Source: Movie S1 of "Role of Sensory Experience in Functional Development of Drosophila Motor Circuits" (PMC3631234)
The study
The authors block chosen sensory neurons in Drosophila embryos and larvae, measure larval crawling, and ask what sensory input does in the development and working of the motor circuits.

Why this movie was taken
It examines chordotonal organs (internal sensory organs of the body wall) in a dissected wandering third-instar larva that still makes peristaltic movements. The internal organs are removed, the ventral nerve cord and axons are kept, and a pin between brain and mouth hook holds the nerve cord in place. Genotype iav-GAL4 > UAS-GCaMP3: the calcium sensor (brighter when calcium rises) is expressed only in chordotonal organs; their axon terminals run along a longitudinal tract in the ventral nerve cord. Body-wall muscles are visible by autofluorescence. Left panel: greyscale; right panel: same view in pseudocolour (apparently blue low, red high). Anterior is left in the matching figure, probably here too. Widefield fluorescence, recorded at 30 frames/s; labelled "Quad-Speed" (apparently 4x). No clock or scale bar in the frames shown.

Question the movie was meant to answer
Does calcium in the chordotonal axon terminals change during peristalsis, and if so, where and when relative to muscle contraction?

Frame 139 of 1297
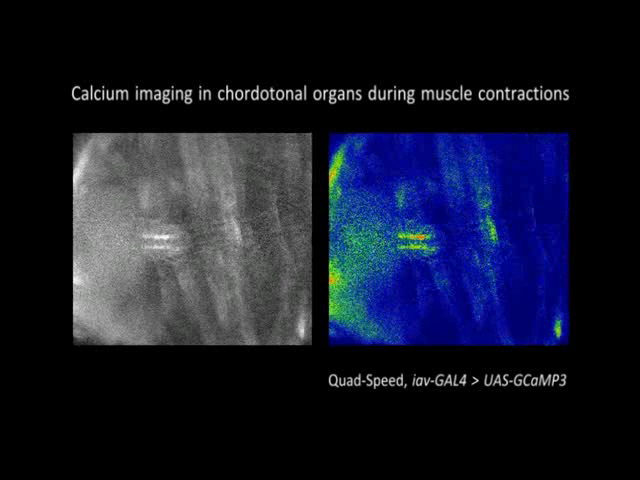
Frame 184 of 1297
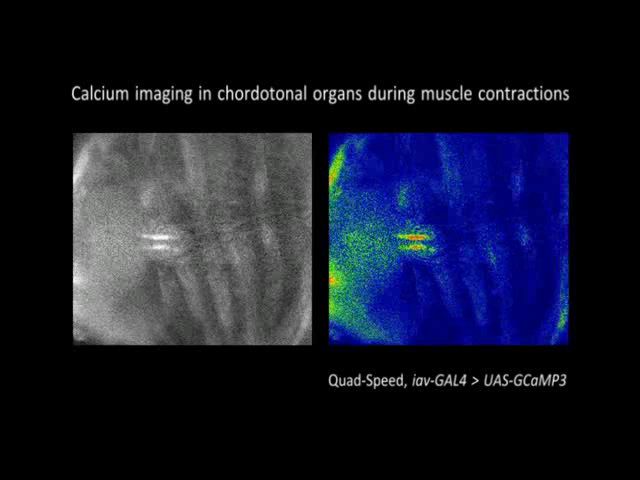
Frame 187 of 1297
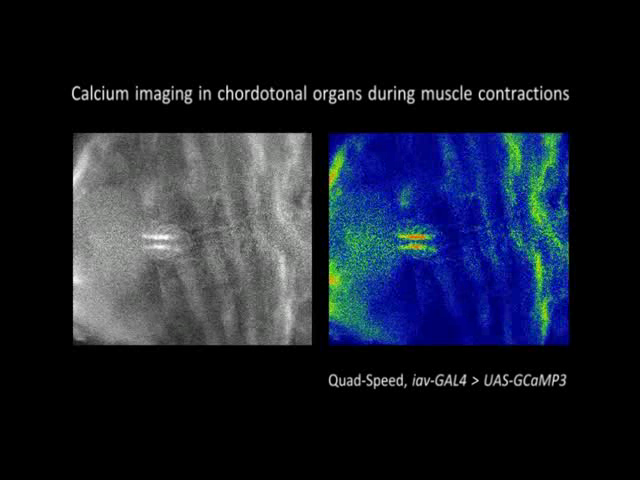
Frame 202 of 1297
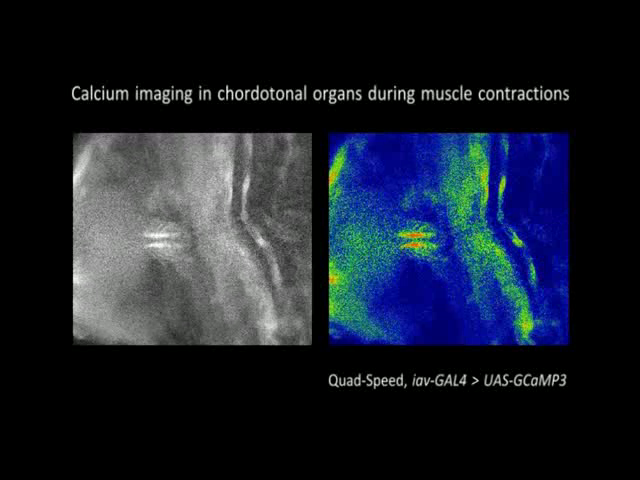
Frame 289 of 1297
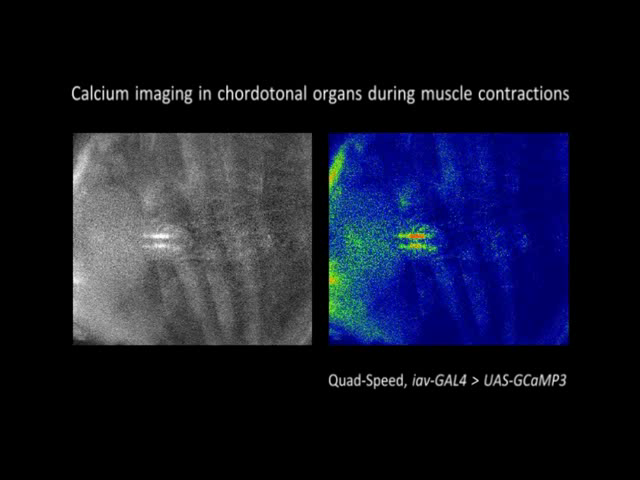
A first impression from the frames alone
Terminal calcium stays high for seconds while the visible body wall is nearly still. In at least four cycles the stronger tract stays bright from its middle toward the posterior for about 4-6 s of real time (assuming 4x) while the visible bands hardly move. At rest, an equally still but unpulled wall goes with low calcium. This complicates my summary's view that these organs report movement rather than sustained length. Inference: hidden posterior segments may still be moving, organs may respond tonically to sustained shortening or tension, or the terminals may receive central drive during the motor command. GCaMP3 decay alone is unlikely to explain a plateau lasting several seconds, because anterior signals in this movie fall in under 2 s.

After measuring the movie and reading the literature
Sense-organ nerve endings brighten before each wave
In one dissected fly larva, the rear nerve endings of the body-wall stretch sensors were bright for about 3 seconds before all 8 crawling waves came into view, while the visible body wall was usually creeping slowly backward; the source paper's own graph already shows most of these shoulders without discussing them as a sustained signal.

Chordotonal organs are stretch and vibration sensors of the larval body wall. The first reader saw posterior terminals stay bright while the visible wall was held back, and wondered whether they report sustained length.

First, what is untested or against. The tail, the organs and cut nerves were not imaged, so the cause cannot be settled. The wall is not still: it creeps backward during holds. One of eight pre-wave windows decays, and in two of eight the anterior tract is raised too. The lower tract is raised but ramps or falls more often than it stays flat, and the upper core is partly clipped.

What is seen is nevertheless solid for this one larva. In fixed 3.2 s windows before each wave's entry, the upper posterior block reads 58.8-66.5 in 8 of 8, against at most 45.4 in 25 rest windows; unclipped flanks and the lower tract are also above every rest window. It does not decay in 7 of 8. The same block falls within 1.6-3.2 s after a wave, so indicator decay alone does not explain it. When the visible wall moves as little as at rest, calcium is still 62.4 against 42.0, but only the visible wall is measured.

The simplest reading is wave initiation. Posterior calcium precedes the visible backward pull in 14 of 15 comparisons over five onsets, by 0.4-1.2 s, and each hold is followed by a contraction entering from behind. Isolated cords begin forward waves with synchronous posterior activity, and A6/A7 muscles contract between waves in intact larvae. I infer that off-screen posterior segments are contracting. The finding therefore does not contradict movement coding. A tonic response stays possible but is weakened by the decaying window, the lower-tract ramps and the transient spiking of lch5, for which large displacements were untested. Central drive would give the same lead.

The data are already in the source paper. Rebuilding its regions reproduces Fig. 4A with the posterior shoulders. Fig. 4B shows no hold panel, and Fig. S1 is fixed anatomy. The text describes propagation and weaker 'sporadic' activity without motor activity. What is left as new is a description: count, lack of decay, and lead. It is a real but plotted feature, probably the sensory side of the preparatory contraction.

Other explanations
These are not exclusive.
1. Tonic response to held length or tension: about 0.2. For: no decay in 7 of 8; calcium the same in still and moving hold samples (62.4 v 63.4), though only visible wall is measured and 12 samples are few. Against: 1 of 8 decays; lower tract often ramps or falls; lch5 recordings show no tonic spiking (large displacements untested).
2. Continuing hidden movement plus indicator summation: about 0.4. For: creep in holds, ramps in the lower tract, slightly staggered onset (frames 127-139 across x 168-156). Against: the upper block is flat through most windows. Untested, as the tail is off screen.
3. Interwave lateral transverse contraction: about 0.1. Would be expected in all segments; anterior tract is low in 6 of 8.
4. Central presynaptic drive: about 0.15. For: calcium leads visible pull in 14 of 15 comparisons. Against: hidden contraction predicts the same lead. Untested without cut nerves.
5. Optical artefact as main cause: about 0.05-0.1. Cord registered, background subtracted, unclipped flanks also raised 8 of 8, fixed boundaries. Residual tilt or out-of-focus light cannot be fully excluded in widefield.
6. GCaMP3 decay alone: under 0.05 (fall 1.6-3.2 s).

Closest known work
Nearest: PMC3631234 (source, opened): same recording, shoulders plotted, not discussed as sustained. Left as new: only the description - count (8 of 8), lack of decay (7 of 8), lead over the visible pull (14 of 15 comparisons in 5 onsets).
PMC11418168 (opened in part): lch5 spikes are transient, no tonic spiking; 'we cannot rule out tonic responses' at large displacement. Differs: spikes at the organ, small imposed stimuli.
PMC10409504 (opened in part): A6/A7 longitudinal and synchronous transverse muscles contract between waves. Differs: no chordotonal recording in the passages read.
PMC4637366 (opened in part): fictive forward waves start with synchronous posterior activity. Differs: motor neurons, isolated CNS.
PMC6624193 (keyword view only): multidendritic proprioceptors in crawling larvae; chordotonal/sustained/tonic matched only its reference list.
Seven searches (open titles and abstracts only) found no paper on sustained chordotonal terminal calcium before waves.

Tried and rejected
Hand-picked holds as the only evidence: replaced by fixed windows before all 8 entries, which added one decaying window and two that are not posterior-only. Drift or muscle glow as whole cause: registered, background-subtracted. Clipping as whole cause: unclipped flanks raised. GCaMP3 decay. Strict one-sidedness: rejected, lower tract also raised in 8 of 8 windows. Speed coding: rho 0.27 between upper posterior calcium and |flow| over the movie; weak, p inflated by autocorrelation, blind to hidden segments. Rest-to-hold displacement: two of five bands hit the search limit; the other three gave 10-11 px. An incomplete event at frames 238-256 raised anterior and posterior tracts together (Uant 40.0, Upost 50.4), so posterior-only is not general. Half-times at window edges not used. Duplicate frames: none.

